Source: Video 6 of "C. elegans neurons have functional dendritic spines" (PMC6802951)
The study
The authors use super-resolution and electron microscopy, live imaging and genetics to ask whether the small protrusions on the dendrites of DD GABAergic motor neurons share structural and functional features with mammalian dendritic spines.

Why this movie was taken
It belongs to the calcium imaging part, without optogenetic stimulation. A living, immobilised worm (muscimol and polybeads) expresses, in DD neurons from the flp-13 promoter, the calcium sensor GCaMP6s (brighter when calcium rises) and cytosolic mCherry (not a calcium sensor, used for comparison). The neuron is DD1. Left: mCherry, magenta; centre: GCaMP6s, green; right: merge, with arrows at spines. The asterisk is not explained in this caption; in other movies of the paper it marks the DD cell body. Single-plane spinning-disk confocal; the printed clock runs from 0 to 84 s. The frame interval is given as 1 s in the methods and 2 s in the text. Scale bar 2 µm.

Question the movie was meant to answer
Does the GCaMP6s signal in the dendritic shaft and spines change over time without stimulation, and how does it compare with mCherry?

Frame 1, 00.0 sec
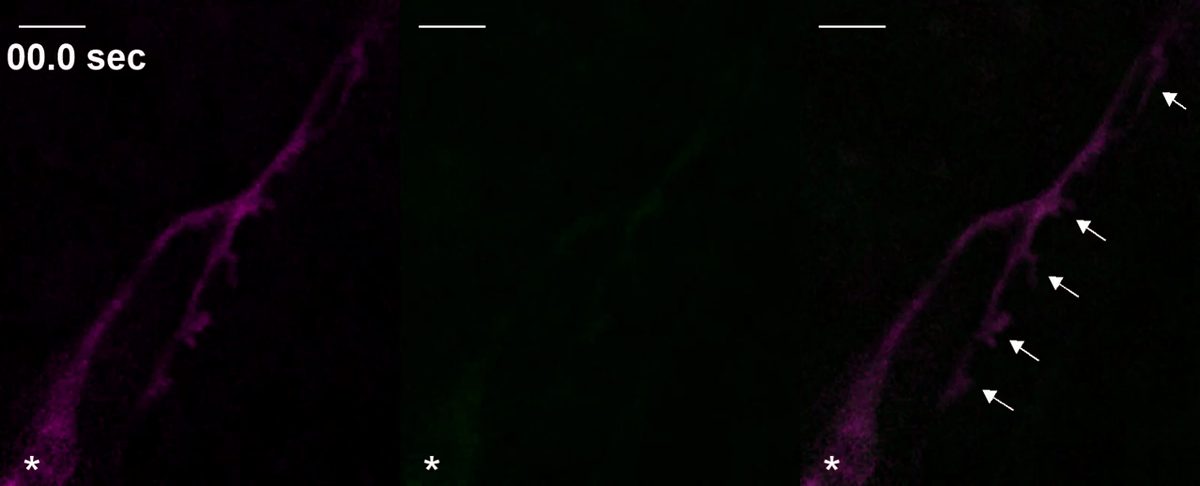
DD1 is a GABAergic motor neuron. In the mature worm, DD neurons receive acetylcholine from cholinergic motor neurons onto their ventral dendrites and release GABA onto dorsal muscle, so that one side of the body relaxes as the other contracts. Here cytosolic mCherry fills the neuron: a process leaves the presumed cell body (asterisk) and meets the dendrite at a junction. One dendritic limb continues away from the soma and the other runs back alongside the process, bearing short protrusions, some slender and some blunter or lobed, which are the spines arrowed here.

When presynaptic neurons release transmitter, receptor-driven depolarisation could raise dendritic calcium through voltage-gated channels, possibly amplified by internal stores. Without optogenetic drive, any transient must come from ongoing circuit or intrinsic activity. Muscimol acts on muscle GABA receptors to paralyse the worm and need not silence its motor circuit. The test is whether GCaMP6s rises while mCherry stays steady, and whether spines and shaft rise together or separately.

At time zero DD1 appears to be at low calcium: GCaMP6s is barely detectable along the shaft near the junction and toward the soma, and essentially absent from the spines, although mCherry shows them in focus. Low sensor expression could also contribute, so later changes matter more than this absolute dimness.

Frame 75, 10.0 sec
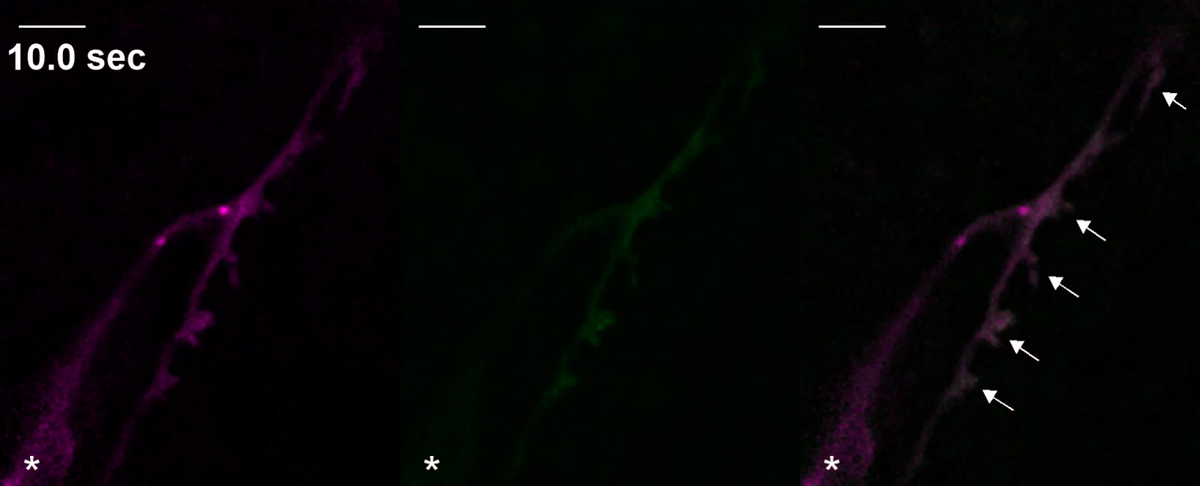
DD1's dendrite undergoes a calcium rise without any optogenetic drive. GCaMP6s stays near its starting level through 8 s, then brightens by 10 s in both dendritic limbs, the junction and several arrowed spines, most clearly the lobed one. The spines therefore do contain sensor, so their earlier darkness mainly reflected low calcium.

mCherry brightens by about a third in the spine-bearing limb, holds beyond the junction and dims at the start of the process toward the soma. GCaMP6s relative to mCherry still rises about 3.5-fold across the dendrite, so focus cannot explain it. Shaft and spines light up within one 2 s step, which hides where calcium entered first. The dendrite also shortens by about 2% along its length, suggesting a slight body contraction. Cholinergic motor neurons excite muscle and GABAergic motor neurons together (PMC2787625), so spontaneous cholinergic input that depolarises the whole dendrite is a good candidate, though intrinsic activity is possible. The process toward the soma responds only weakly.

Separately, mCherry puncta become distinct in that process at 8 s and lie closer to the junction at 10 s. If they are the same two, they moved roughly 0.3–0.6 µm/s, suggesting motor-driven cargo, perhaps mCherry-containing endolysosomes. They have no matching GCaMP6s spots.

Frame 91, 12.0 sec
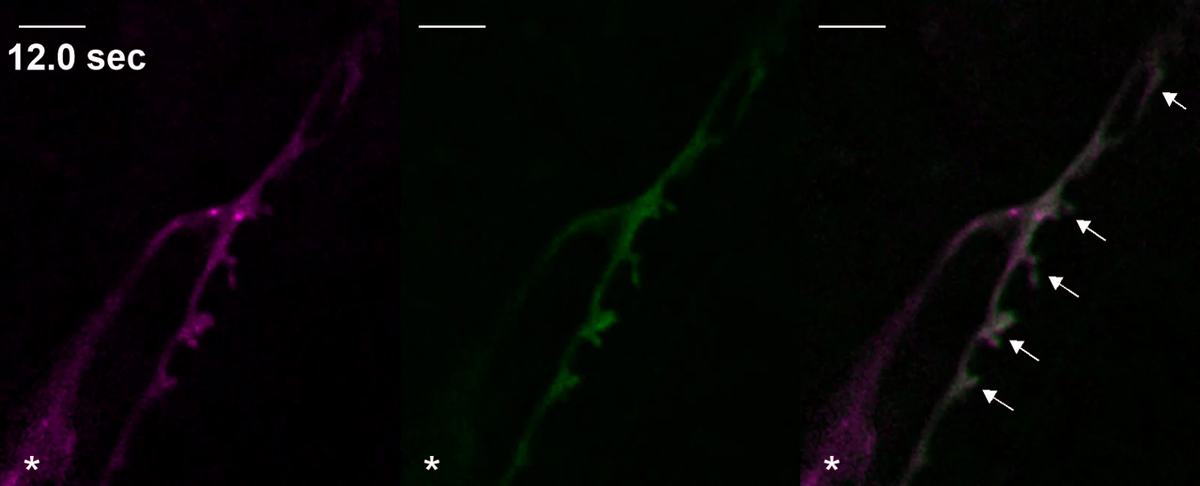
DD1's calcium rise is still building: between 10 and 12 s, GCaMP6s brightens markedly through both dendritic limbs, the junction and the arrowed spines. mCherry holds at the junction and beyond it, so the gain there is calcium. In the spine-bearing limb mCherry also brightens, to roughly 1.5 times its starting level, so part of that gain is focus or tissue movement; GCaMP6s relative to mCherry still about doubles. The slender spine, faint at 10 s, is now clearly outlined, and the lobed spine remains among the brightest sites. Continued growth over at least one further step suggests sustained or repeated calcium entry, probably through voltage-gated channels, although GCaMP6s also integrates and outlasts brief events. The process toward the soma now responds near the junction but fades sharply toward the cell body, so the signal is strongest in the dendrite. The dendrite is now about 3% shorter than at rest, consistent with a slight body contraction accompanying the rise.

If the mCherry puncta are the same two, the trailing one advanced about 1.8 µm and the leading one about 0.5 µm into the junction. Their unequal steps favour independent motor-driven transport over tissue drift.

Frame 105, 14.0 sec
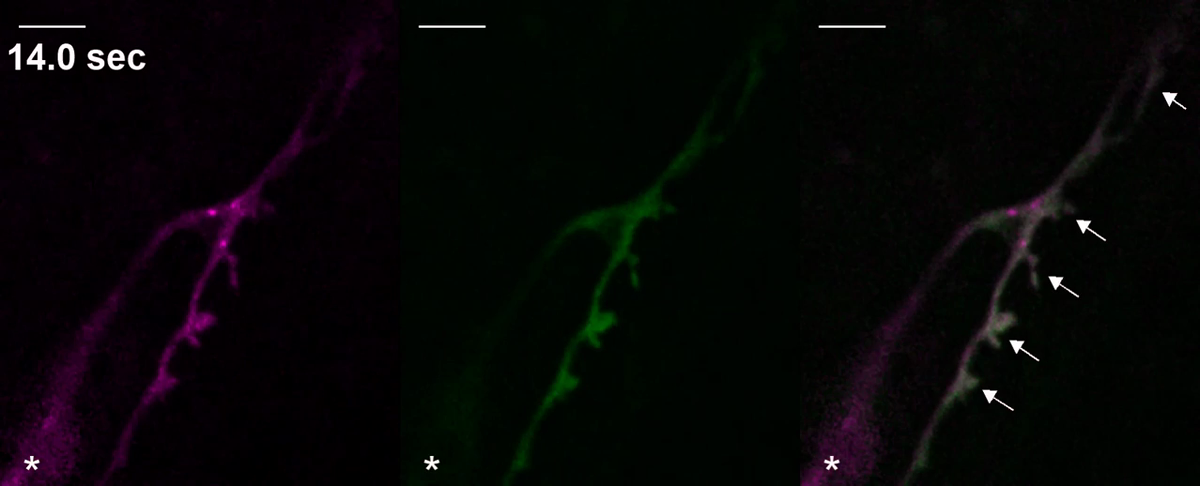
DD1 holds calcium high in its spine-bearing dendrite, and the rise now reaches more strongly into the start of the process toward the soma. GCaMP6s brightens there next to the junction without a matching mCherry gain, fitting continued depolarisation or diffusion of calcium and calcium-bound sensor; it still fades toward the cell body. The lobed and last arrowed spines brighten further together with their shaft, but mCherry there rises as well, to about twice its starting level. Relative to mCherry their GCaMP6s is level, so calcium has reached a plateau and no spine shows an independent transient at this sampling. Beyond the junction, the other limb dims in both channels by a similar fraction, so focus or movement explains that loss rather than local calcium clearance. The dendrite stays slightly shortened.

One mCherry punctum stays in the process just before the junction, while another appears in the spine-bearing limb. If it is the one previously at the junction, it travelled about 1 µm, roughly 0.5 µm/s, consistent with motor-driven cargo entering the dendrite while its neighbour paused. A fainter spot remaining at the junction makes that identity uncertain.

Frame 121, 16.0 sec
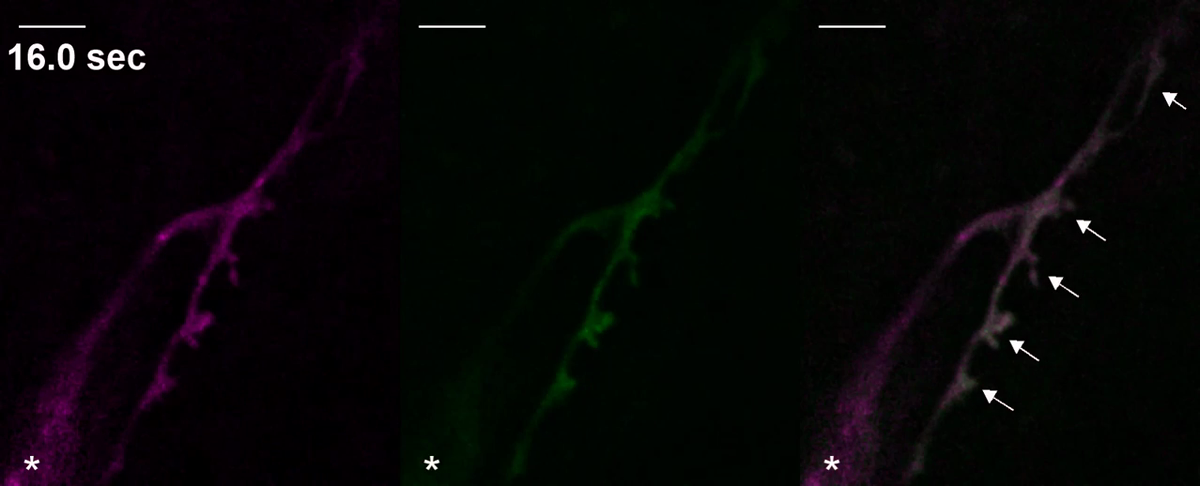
DD1 has started to clear calcium: GCaMP6s dims through the junction, both dendritic limbs and the start of the process toward the soma. The evidence is clearest outside the spine-bearing limb: mCherry holds in the process start, where GCaMP6s falls by nearly half, and partly recovers in the limb beyond the junction while GCaMP6s drops further. That opposite change makes loss of focus or bleaching an unlikely cause. In the spine-bearing limb mCherry also falls by about a sixth, so part of the dimming there is focus, but GCaMP6s drops roughly twice as much. The slender spine fades along with its shaft, while the lobed spine remains among the brightest sites, which could reflect its larger volume. Calcium entry has probably slackened as depolarisation wanes, letting membrane pumps, exchangers and ER uptake dominate. The dendrite has returned to nearly its resting length, so the slight contraction seems to have ended before the calcium cleared.

A fainter mCherry spot lies about 1.2 µm farther along the spine-bearing limb, consistent with continued transport. Another lies in the limb beyond the junction, about 1 µm from the spot last seen at the branch, so cargo may enter both limbs. A third appears in the process about 1.7 µm somaward of the paused punctum, which is now gone: it either reversed or was replaced by newly arriving cargo.

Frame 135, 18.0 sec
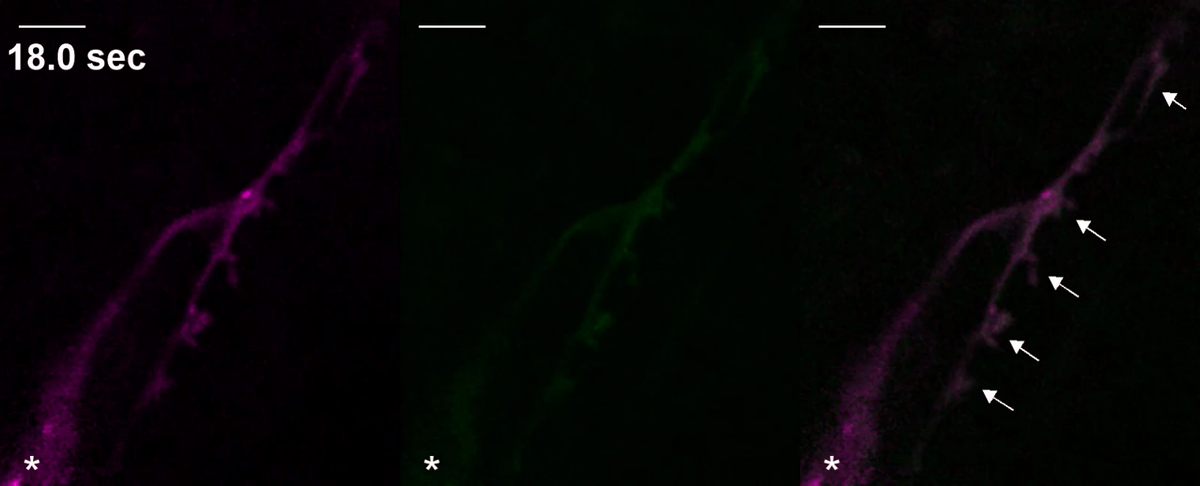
DD1 is now clearing most of its calcium load: between 16 and 18 s GCaMP6s falls sharply through the junction, both dendritic limbs and the spines, ending a rise that lasted roughly 8 s. At the junction and in the other limb, mCherry holds or brightens, so the fall there is a real calcium decline. mCherry dims along the whole spine-bearing limb, by about a sixth at the slender spine and a third at the last one, so a focus change exaggerates the loss there; GCaMP6s relative to mCherry still halves. The slender and lobed spines keep a faint signal and recover broadly together with the shaft. Such a fast drop suggests calcium entry has largely stopped, leaving pumps, exchangers and ER uptake to restore rest.

The mCherry punctum in the process is gone and a bright one sits at the junction. If it came from the process it moved about 2.9 µm, or 1.4 µm/s; a shorter step of about 0.6 µm back from the spot in the limb beyond the junction explains it equally well, so its origin stays open. A spot at the lobed spine's base fits onward transport of the dendritic punctum at about 0.5 µm/s.

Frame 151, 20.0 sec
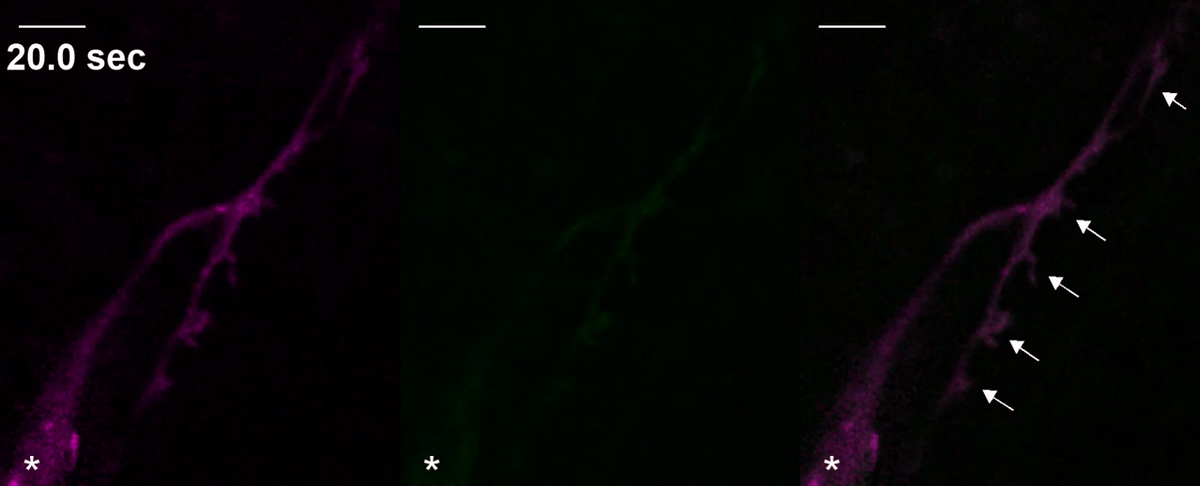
DD1 has nearly completed its recovery: GCaMP6s falls again through the junction, both dendritic limbs and the process toward the soma, approaching its dim starting state while mCherry largely holds. The lobed spine retains the clearest faint spine signal and the slender spine only a trace, so shaft and spines still return to rest broadly together. In the last arrowed spine, mCherry holds or brightens slightly as GCaMP6s nearly vanishes, so its loss over this step is probably calcium clearance rather than defocus. With entry apparently over, pumps, exchangers and ER uptake are probably removing the residue, with slow unbinding from GCaMP6s stretching the tail.

The bright mCherry punctum has left the junction. A weaker one about 1 µm somaward could be the same cargo reversing at 0.5 µm/s, but another spot in the spine-bearing limb leaves its identity open. A bright mCherry body at the soma's edge has moved or come into focus, possibly an endolysosome.

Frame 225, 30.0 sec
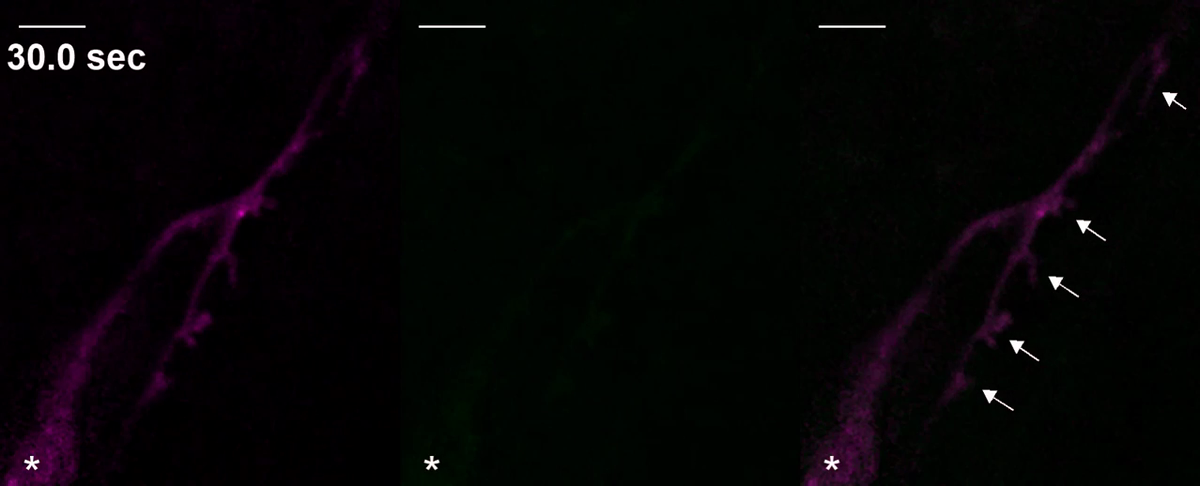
DD1 has completed its calcium recovery and now sits at rest: GCaMP6s loses its residual glow mostly by about 26 s and is barely detectable at 30 s in the shaft and spines. The lobed spine's faint remnant fades alongside the dendrite, giving no evidence of lasting calcium trapping there. mCherry still outlines the spines and both limbs, so defocus cannot account for the silence. Without renewed input, pumps and exchangers probably hold calcium low.

Cargo movement continues while calcium is low. An mCherry punctum lies about 1.8 µm farther somaward in the process at 22 s, which supports the suggested reversal at roughly 0.9 µm/s if it is the same cargo. Another punctum is faint at the junction at 22 s, then compact and nearly still there through 30 s, perhaps paused where the microtubule tracks meet. The bright body at the soma's edge weakens at 22 s, is only a trace at 24 s and is gone by 26 s, having moved or left the focal plane.

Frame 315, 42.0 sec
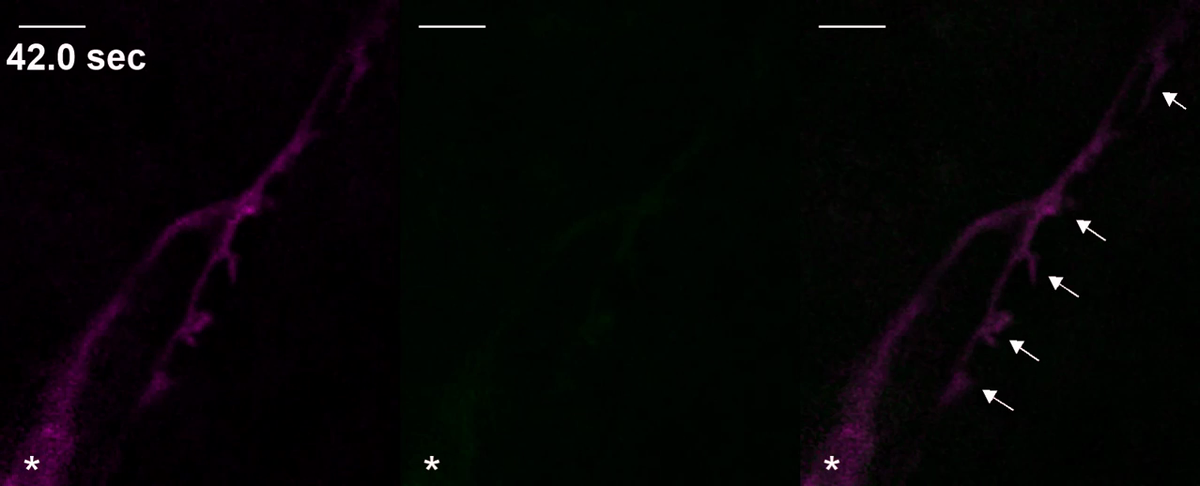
DD1 remains at rest: GCaMP6s stays barely detectable through the shaft, junction and spines in the sampled frames from 30 to 42 s, with no second calcium rise. The lobed spine shows a very faint glow around 38–42 s, but its change is within frame-to-frame flicker and could reflect the spine's volume and sensor content, so it does not count as a local transient. mCherry still outlines the arrowed spines, so the neuron remains in view and the silence probably reflects low calcium. With the first event cleared, this quiet stretch suggests that calcium entry is intermittent, perhaps because strong cholinergic drive arrives only occasionally; one event cannot establish a rhythm.

The spines keep their basic shapes while calcium is low. The mCherry punctum at the junction shifts by only about 0.1–0.2 µm, spreads slightly by 40 s and dims by 42 s. This fits cargo paused at the branch that is now leaving or slipping out of focus.

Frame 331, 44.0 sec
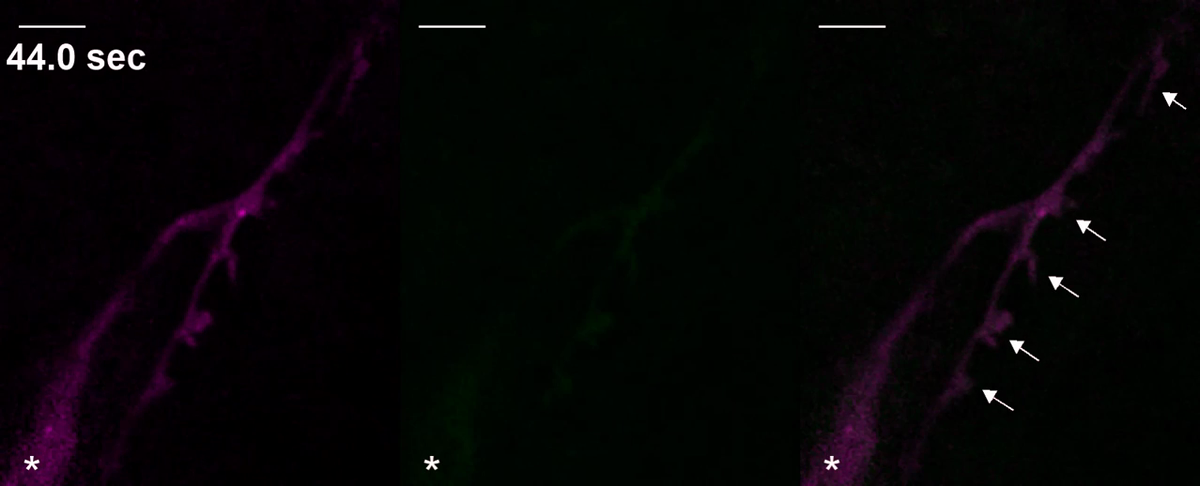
DD1 appears to be starting a second, still weak calcium rise after the quiet stretch. Between 42 and 44 s, GCaMP6s brightens slightly but together through the junction, both dendritic limbs, the lobed spine and, faintly, the slender spine and the cell-body region. mCherry shows no matching general gain, so the shared increase is probably calcium. The last arrowed spine is less secure: mCherry there dims and reveals more of the adjoining shaft, pointing to a small local focus change.

The breadth of the rise favours mild depolarisation across the neuron, perhaps from renewed cholinergic input, over entry confined to one spine. It remains far below the first peak, so the next steps must show whether it grows.

The mCherry punctum at the junction is compact and bright again, only about 0.2 µm from its earlier position; its dimming at 42 s was therefore probably focus, not departure, and the cargo remains paused.

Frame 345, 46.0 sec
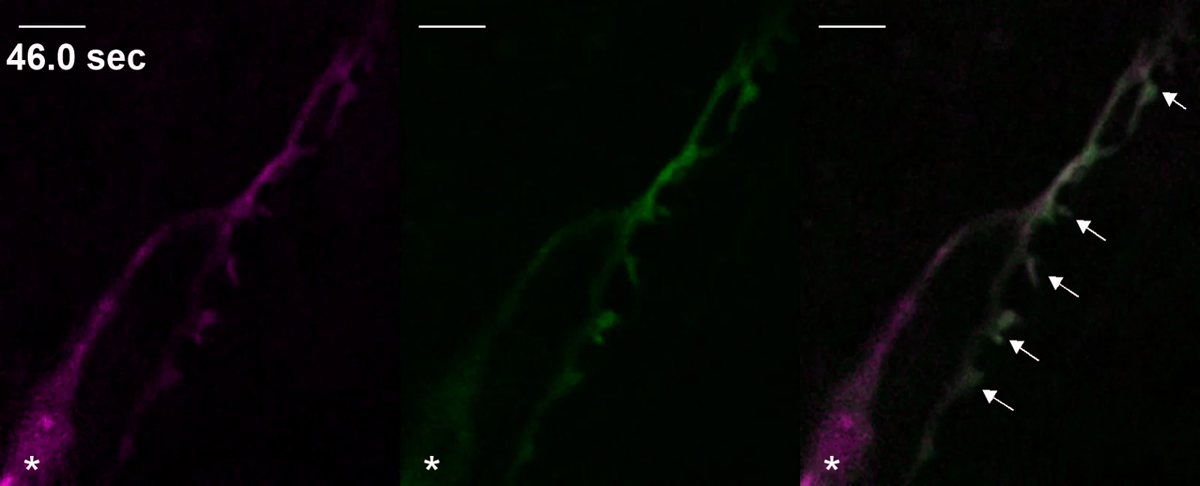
DD1 launches its second calcium rise in earnest, which confirms that the faint glow at 44 s was its onset. By 46 s GCaMP6s has brightened sharply in both dendritic limbs, the junction and all the arrowed spines, most strongly in the limb beyond the junction. mCherry dims at the junction and through much of the spine-bearing limb, so the gain there is calcium. Such breadth within 2 s again favours dendrite-wide depolarisation opening voltage-gated channels.

The dendrite shortens abruptly by about 9–10%: its two ends move toward each other along its axis, the far end by more than 0.5 µm. This is a much stronger version of the slight shortening in the first event and probably reflects a local body contraction, although tilting out of plane could add to it. Cholinergic motor neurons excite both muscle and GABAergic motor neurons (PMC2787625), so the coincidence favours shared cholinergic drive, without proving it. Because the faint glow came first, movement is unlikely to have triggered the rise.

The lobed and slender spines outshine the shaft between them, but mCherry fades in that shaft too, so this is not evidence of spine-restricted calcium. The process toward the soma responds along its length: its start falls out of focus, to about a third of its mCherry, yet GCaMP6s there still doubles. The cell-body region gains less. The junction's mCherry punctum disappears, but the focus change prevents calling this cargo departure.

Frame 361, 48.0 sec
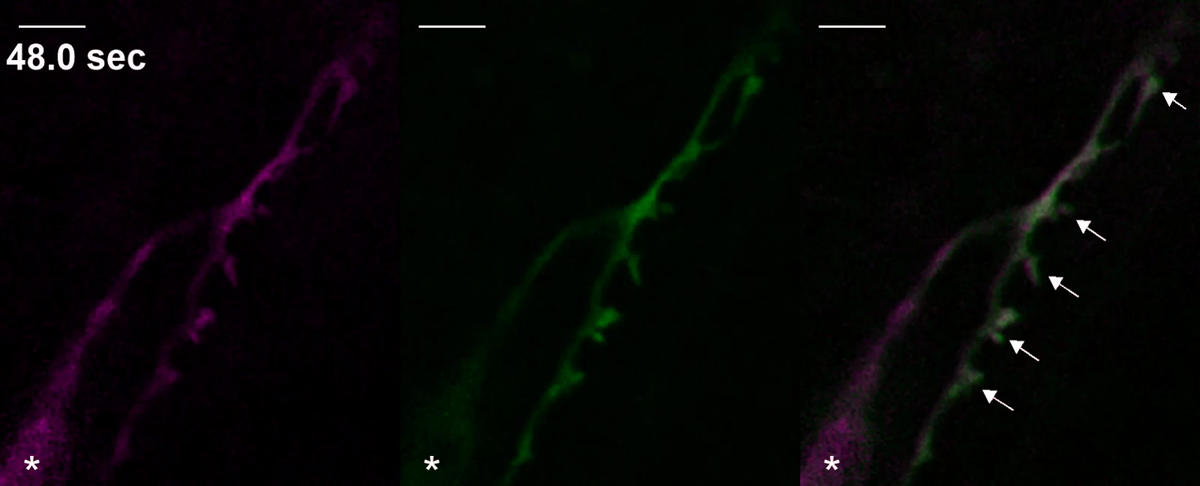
DD1's second calcium rise is still building at the junction and in the spine-bearing limb, and the process toward the soma brightens further. At the start of that process mCherry holds or dims while GCaMP6s gains, so this is calcium. The signal again fades toward the cell body, but the soma region now clearly exceeds its resting level, more than in the first event. Calcium probably enters mainly in the dendrite and then spreads by diffusion or weaker local entry.

The spine-bearing limb brightens, and its shaft now links the slender, lobed and last arrowed spines almost continuously. mCherry recovers there too, so part of that gain is the limb returning to focus, which supports reading the earlier shaft gaps as a focus effect rather than spine-restricted calcium. The limb beyond the junction has instead begun to dim slightly at steady mCherry, so it seems to peak a step earlier than the rest.

Relative to mCherry, this peak is about a third higher than the first. The dendrite is still about 8–9% shortened, so the stronger calcium rise coincides with the stronger contraction, as expected if a larger bout of motor drive reaches both.

The bright mCherry body in the soma region fades along with its surroundings, so cargo movement cannot be separated from the focus shift.

